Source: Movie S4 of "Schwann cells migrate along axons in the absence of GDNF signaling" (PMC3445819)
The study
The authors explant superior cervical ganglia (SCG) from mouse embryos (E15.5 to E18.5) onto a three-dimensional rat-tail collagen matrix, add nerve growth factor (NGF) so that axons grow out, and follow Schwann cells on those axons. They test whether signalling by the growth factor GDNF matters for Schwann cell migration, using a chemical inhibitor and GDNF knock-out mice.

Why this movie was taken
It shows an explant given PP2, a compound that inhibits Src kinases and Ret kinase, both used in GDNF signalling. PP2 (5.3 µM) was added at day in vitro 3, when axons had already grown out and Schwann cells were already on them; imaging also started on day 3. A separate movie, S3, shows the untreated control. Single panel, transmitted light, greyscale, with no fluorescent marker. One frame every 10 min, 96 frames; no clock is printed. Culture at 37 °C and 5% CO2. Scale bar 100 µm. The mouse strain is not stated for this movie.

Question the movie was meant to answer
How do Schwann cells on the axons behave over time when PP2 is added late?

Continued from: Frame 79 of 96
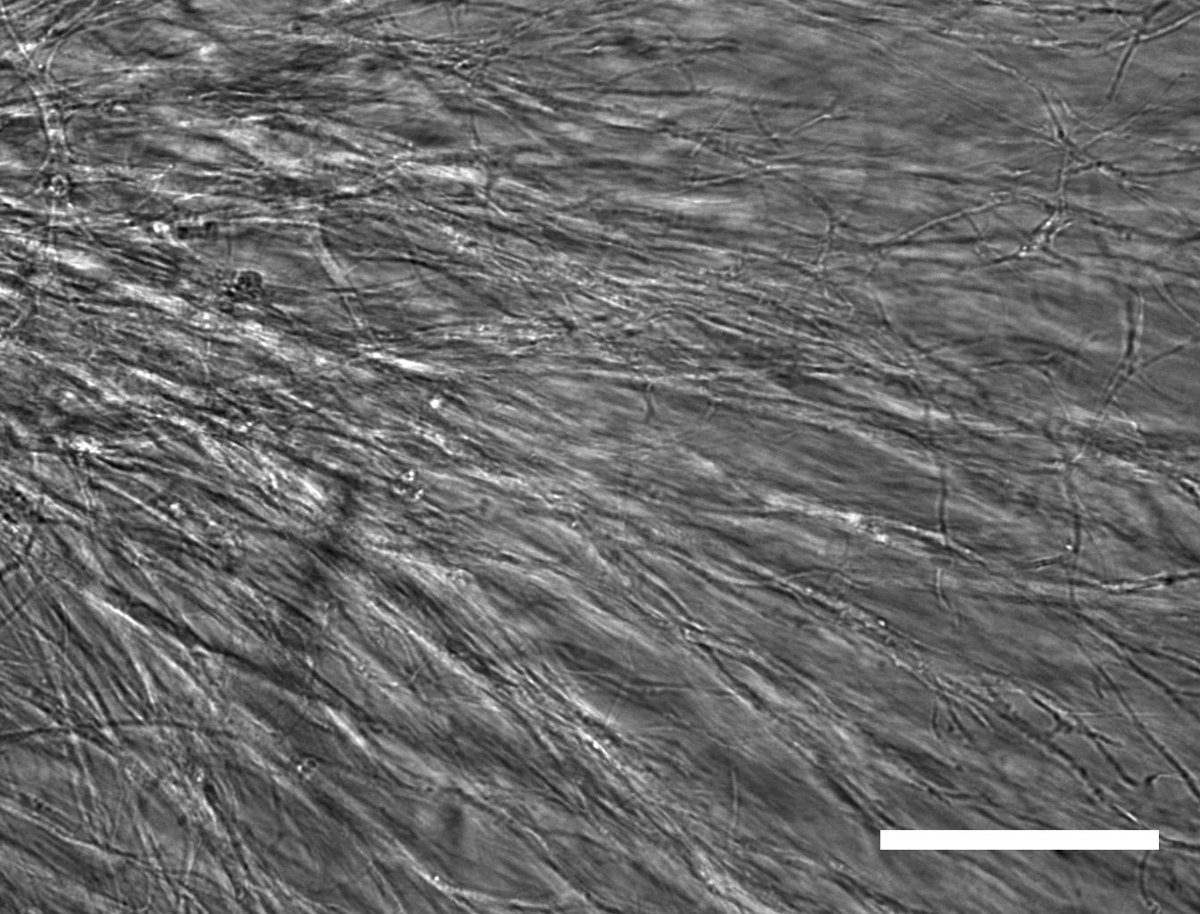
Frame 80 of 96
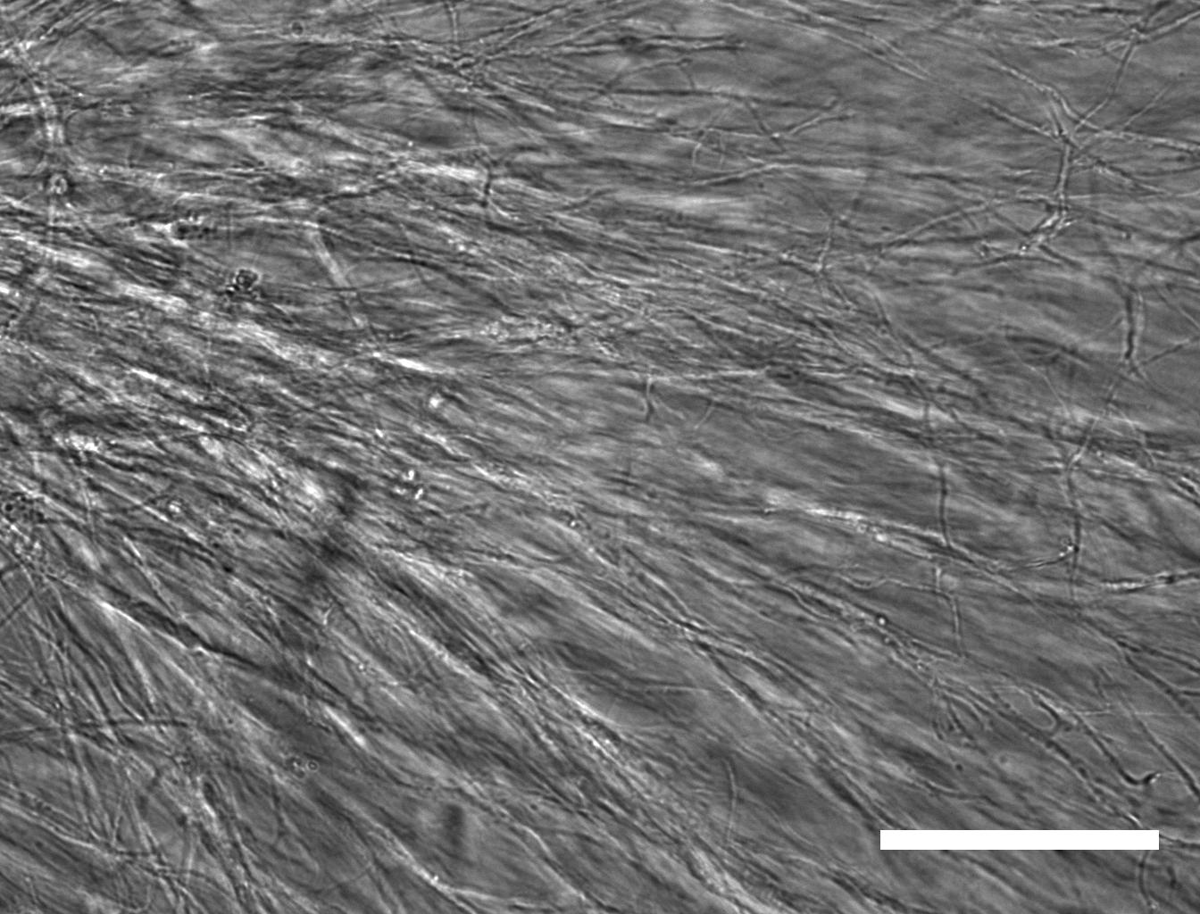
The cells along the proximal axons mostly hold their positions over these 10 minutes, and no probable Schwann cell visibly advances. The small ring on the strand crossing the fan stays at its site, with a brighter centre. That favours a real rounded cell or large vacuole over a passing focus effect, although two frames cannot separate the two. The body beside the dark granule row again looks like a short streak rather than a compact spot. The contraction or vesicle fusion I suggested was therefore more likely refocusing, or a brief change that reversed.

The raspberry-like cell and the second cluster stay put, their granules altered only in sharpness and brightness. On the middle outer bundle, the paired bright spots give way to a thinner, longer profile without outward travel. A Schwann cell re-extending would fit, but the focal plane has shifted again. The main axon bundles remain continuous, so loss of their track does not explain this short pause, nor can PP2 be credited with it.

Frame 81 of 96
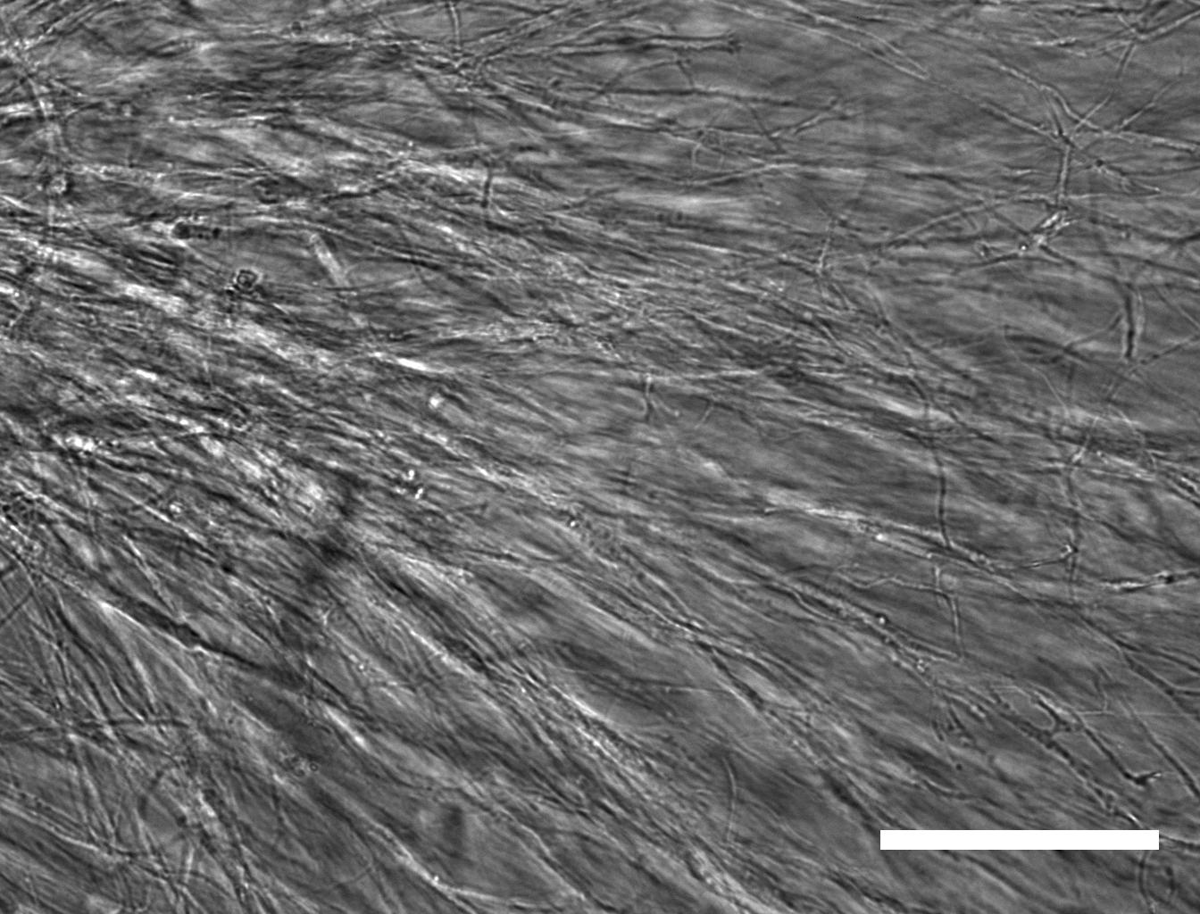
The cells among the proximal axons hold their positions over these 10 minutes, and no probable Schwann cell visibly advances. The raspberry-like cell stays at its site but now resolves into a ring around a central dot with granules beside it. That suggests one larger vacuole or engulfed body among smaller ones, although the focal plane has shifted again and may simply reveal this arrangement.

The small ring on the strand crossing the fan becomes a less defined, bright granular spot in the same place. Its persistence still favours a real cell or vacuole, but its rounded outline depends on focus. The dark granule row and its neighbour also stay together without travel.

On the middle outer bundle, the cell's profile remains thin and elongated but dimmer, so further re-extension cannot be claimed. The main axon bundles stay continuous, and the sharper outer fibre endings probably reflect refocusing, not growth. So short a pause says nothing specific about PP2.

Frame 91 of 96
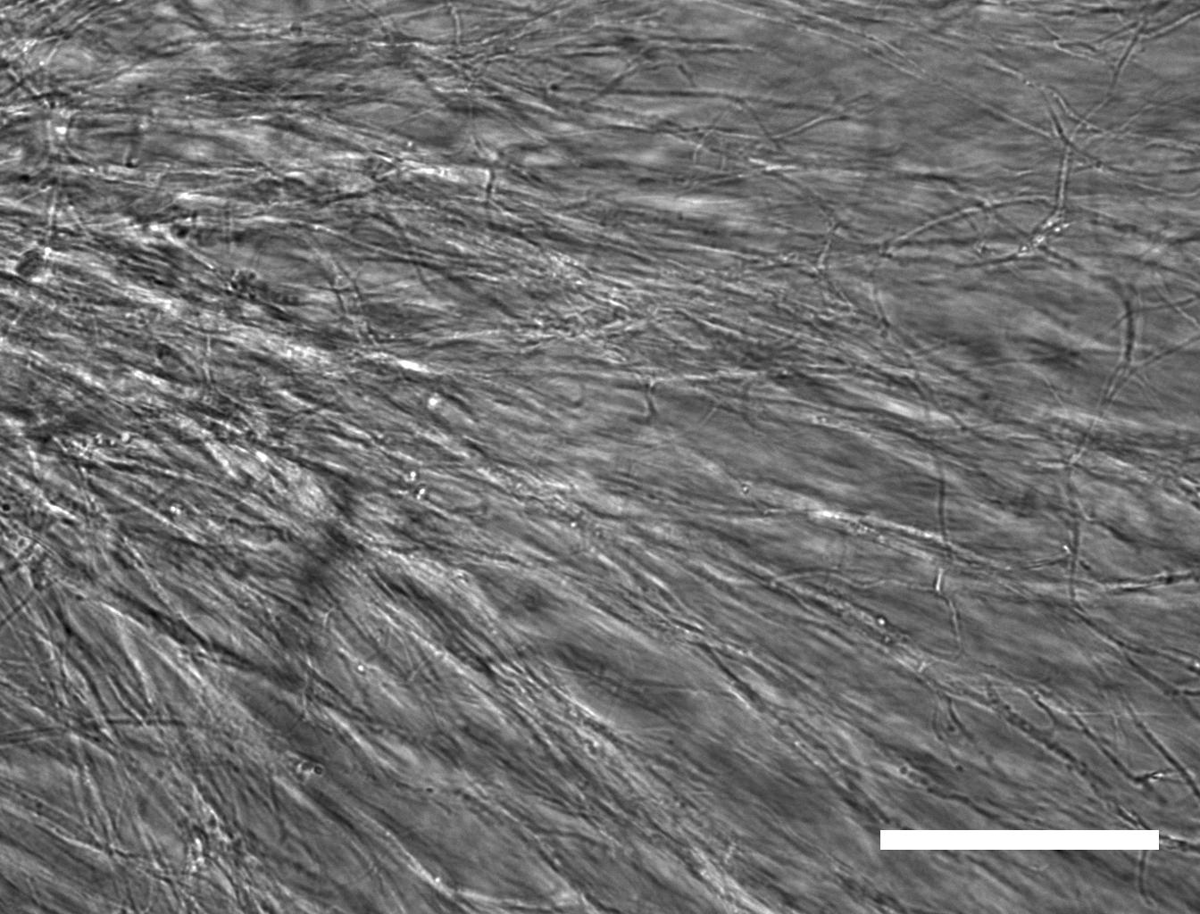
Probable Schwann cells move outward on at least three strands. The cell beyond the proximal fork, which had been a long granular body, gathers into a compact one and advances about 20 µm in these 100 minutes. On the middle bundle the former leading body fades from view, and the swelling behind it moves up by about 14 µm. In the lower middle fan a small refractile body gains nearly 20 µm. These speeds, roughly 8–13 µm/h, show slow but persistent migration in the presence of PP2, and the main bundles that serve as tracks remain continuous.

Nearer the ganglion, a granular cell comes into view and then holds its place. A dark oval body about 12 µm long becomes distinct roughly 70 minutes into the interval. It could be a Schwann cell or macrophage rounding up, or a cell rising into focus. The small ring about 30 µm away on the crossing strand had vanished within the first 20 minutes, so its brief persistence was weaker evidence for a lasting cell or vacuole than I suggested.

The raspberry-like cell stays put for the whole interval, again favouring stable vacuoles or retained debris over rapid breakup.

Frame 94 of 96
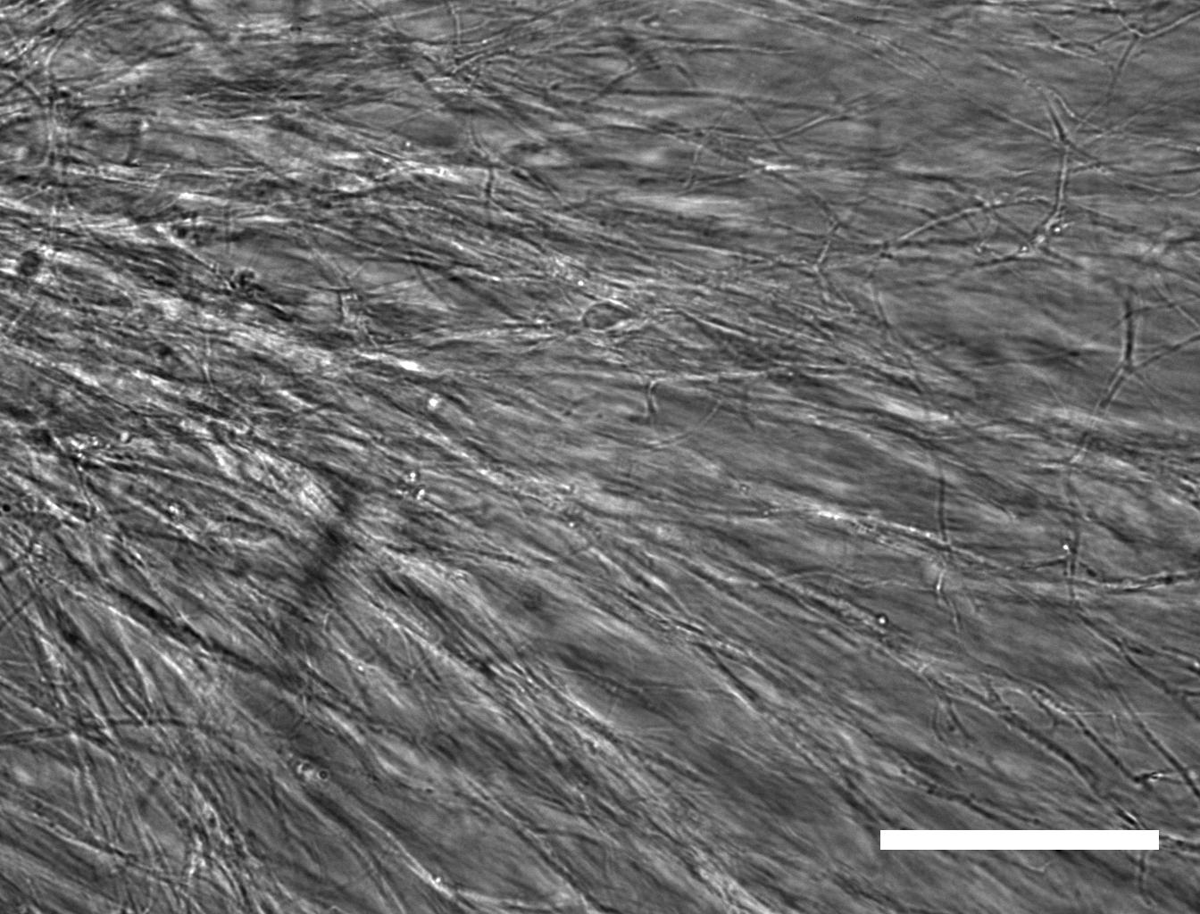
The cell that has been travelling from the proximal fork probably rounds its body on converging strands in the middle of the dense fan. As its granular form creeps another 7 µm or so outward, an oval outline about 15–17 µm long, tapering into fibres at both ends, takes shape at its front over the last 20 minutes. A Schwann cell soma bulging around its nucleus while its processes stay on the axons would look like this. A separate cell coming into focus there, or a gap between two parting strands, remains possible.

Nearer the ganglion, the dark oval body and the raspberry-like cell keep their places, as does the row of round granules, so these cells are neither travelling nor breaking up. An angular profile on a nearby strand sharpens midway and persists, but the focal plane shifts at that step.

The swelling on the middle bundle gains no more than a micrometre or two. Main bundles remain continuous, so the track is still available, and half an hour of little travel in one cell does not by itself implicate PP2.

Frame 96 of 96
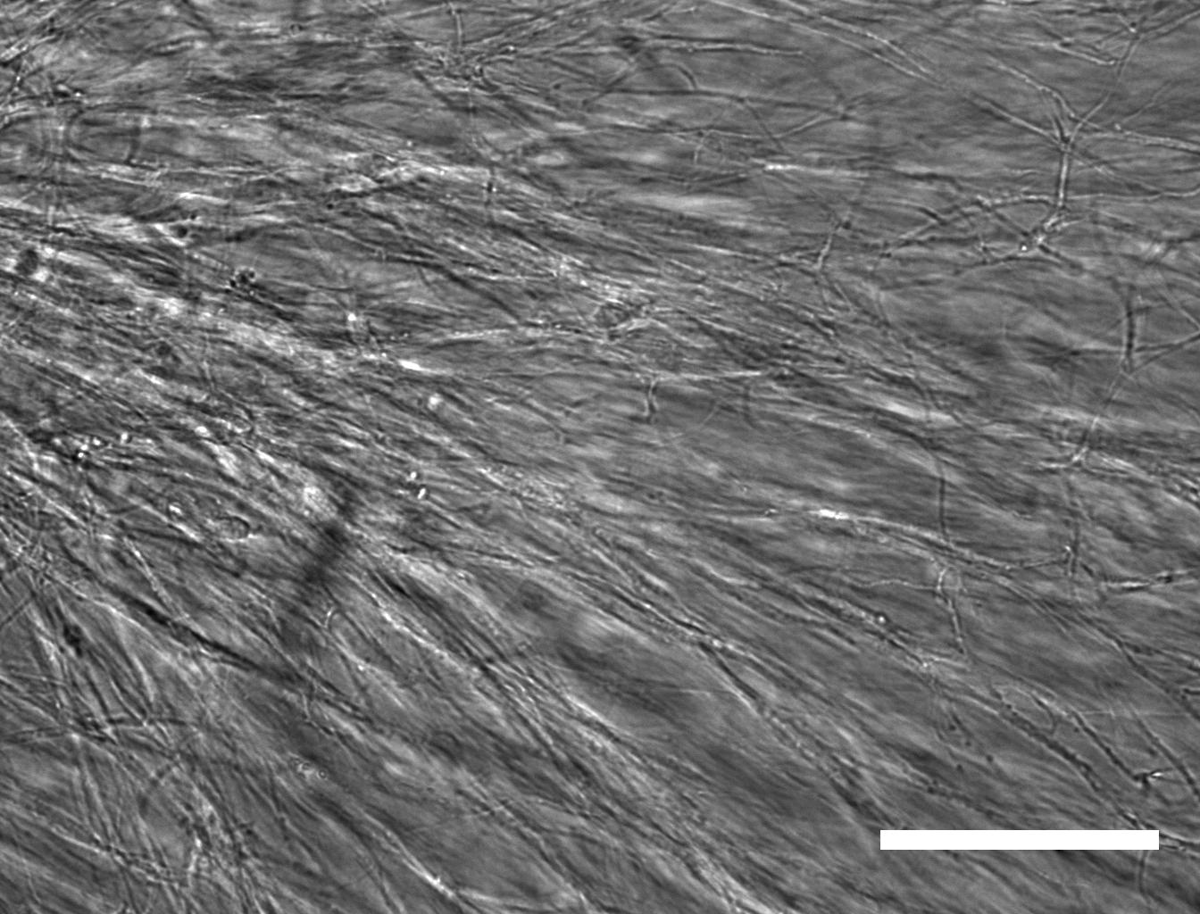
The probable Schwann cell on the converging strands continues outward by about 4 µm in these 20 minutes, and its oval outline gives way to a granular patch. A soma changing shape as it advances would do this, though focus may contribute. Another oval, about 12–14 µm long, sharpens step by step among the lower proximal axons. It could be a Schwann cell soma bulging around its nucleus, but refocusing explains it as well.

The raspberry-like cell and the dark oval body keep their places. On the middle bundle, the probable Schwann cell looks more compact and refractile without clear advance, consistent with a contracted soma or a focus change.

Across nearly 16 hours, the main axon bundles remain continuous, and several probable Schwann cells have travelled slowly outward, two of them by roughly 100 µm with pauses. Late PP2 therefore leaves directed migration possible on an intact track. Whether it is slowed needs comparison with the control, and Src inhibition alone could slow it without showing a specific need for GDNF.

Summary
Sympathetic neurons of the ganglion send NGF-supported axons into collagen, and Schwann cells use these axons as tracks. Here the tracks lasted: main bundles stayed continuous for all 15 h 50 min under PP2. Some outer fibres lengthened during the first 7 h, though focus shifts make individual cases uncertain.

Several probable Schwann cells migrated outward, slowly and with pauses. One swelling moved nearly 30 µm between frames 7 and 17. Another travelled about 110 µm along a middle bundle between frames 19 and 75 (about 12 µm/h), resting for about 2 h on the way, then slipped back a few micrometres and faded; a second swelling followed it. A body near the proximal fork covered about 100 µm between frames 42 and 96 (about 11 µm/h). A small body in the lower middle fan moved nearly 50 µm after frame 68. Nearly all sustained movement was away from the ganglion.

Granular clusters appeared in place at about 2.7 and 4.2 h, and a raspberry-like cell at 9.5 h. None visibly travelled.

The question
After late PP2, probable Schwann cells remain on intact axons, change shape and keep migrating outward at roughly 8–16 µm/h. Frames 26, 36, 54, 60 and 72 show the middle-bundle cell; frames 48, 58, 64, 84 and 94 show the cell from the proximal fork. Continuity is least certain at frames 46–54 for the first and at frames 54–58 and 74–84 for the second. I saw no general detachment or axon breakdown.

In the companion control (movie S3), the clearest moving bodies cover 70–140 µm in 2–4 h, about 30 µm/h, and other cells pause. Slowing rather than arrest is therefore the best reading, but it rests on a few cells in one explant each, in fields that differ in axon density and focus. Without a marker, cell identity is uncertain. The movie has no pre-drug period and cannot separate Ret, Fyn–NCAM and general Src effects.

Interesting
Cells under PP2 move steadily rather than in fast runs. If weakened Src-dependent adhesion turnover limits speed but not direction, this is what one would expect; that is a guess. Tracking labelled Schwann cells before and after PP2, with the inactive analogue PP3 and a Ret-selective inhibitor, would test it.

Some granular cells stay in place for hours: the second cluster remains recognisable from frame 26 to 96, and the raspberry-like cell from 58 to 96. They may hold vacuoles or engulfed debris. Similar raspberry-like bodies appear in the control, so PP2 is not needed for them. Schwann cell and macrophage markers, a lysosomal dye and a death reporter would identify them.

A small proximal body swells to about 8 µm and collapses within roughly two hours (frames 26–42). It could be a bleb or a reversible axonal swelling. My confidence is moderate to low; membrane and axonal labels with z-stacks would tell.

A Y-shaped fork of outer fibres comes into focus within the first 30 minutes and persists to frame 96. One arm is already faint in frame 1, so its formation was not seen. It could be a branch, or adhesion between crossing axons; sparse labelling of single neurons would separate these.

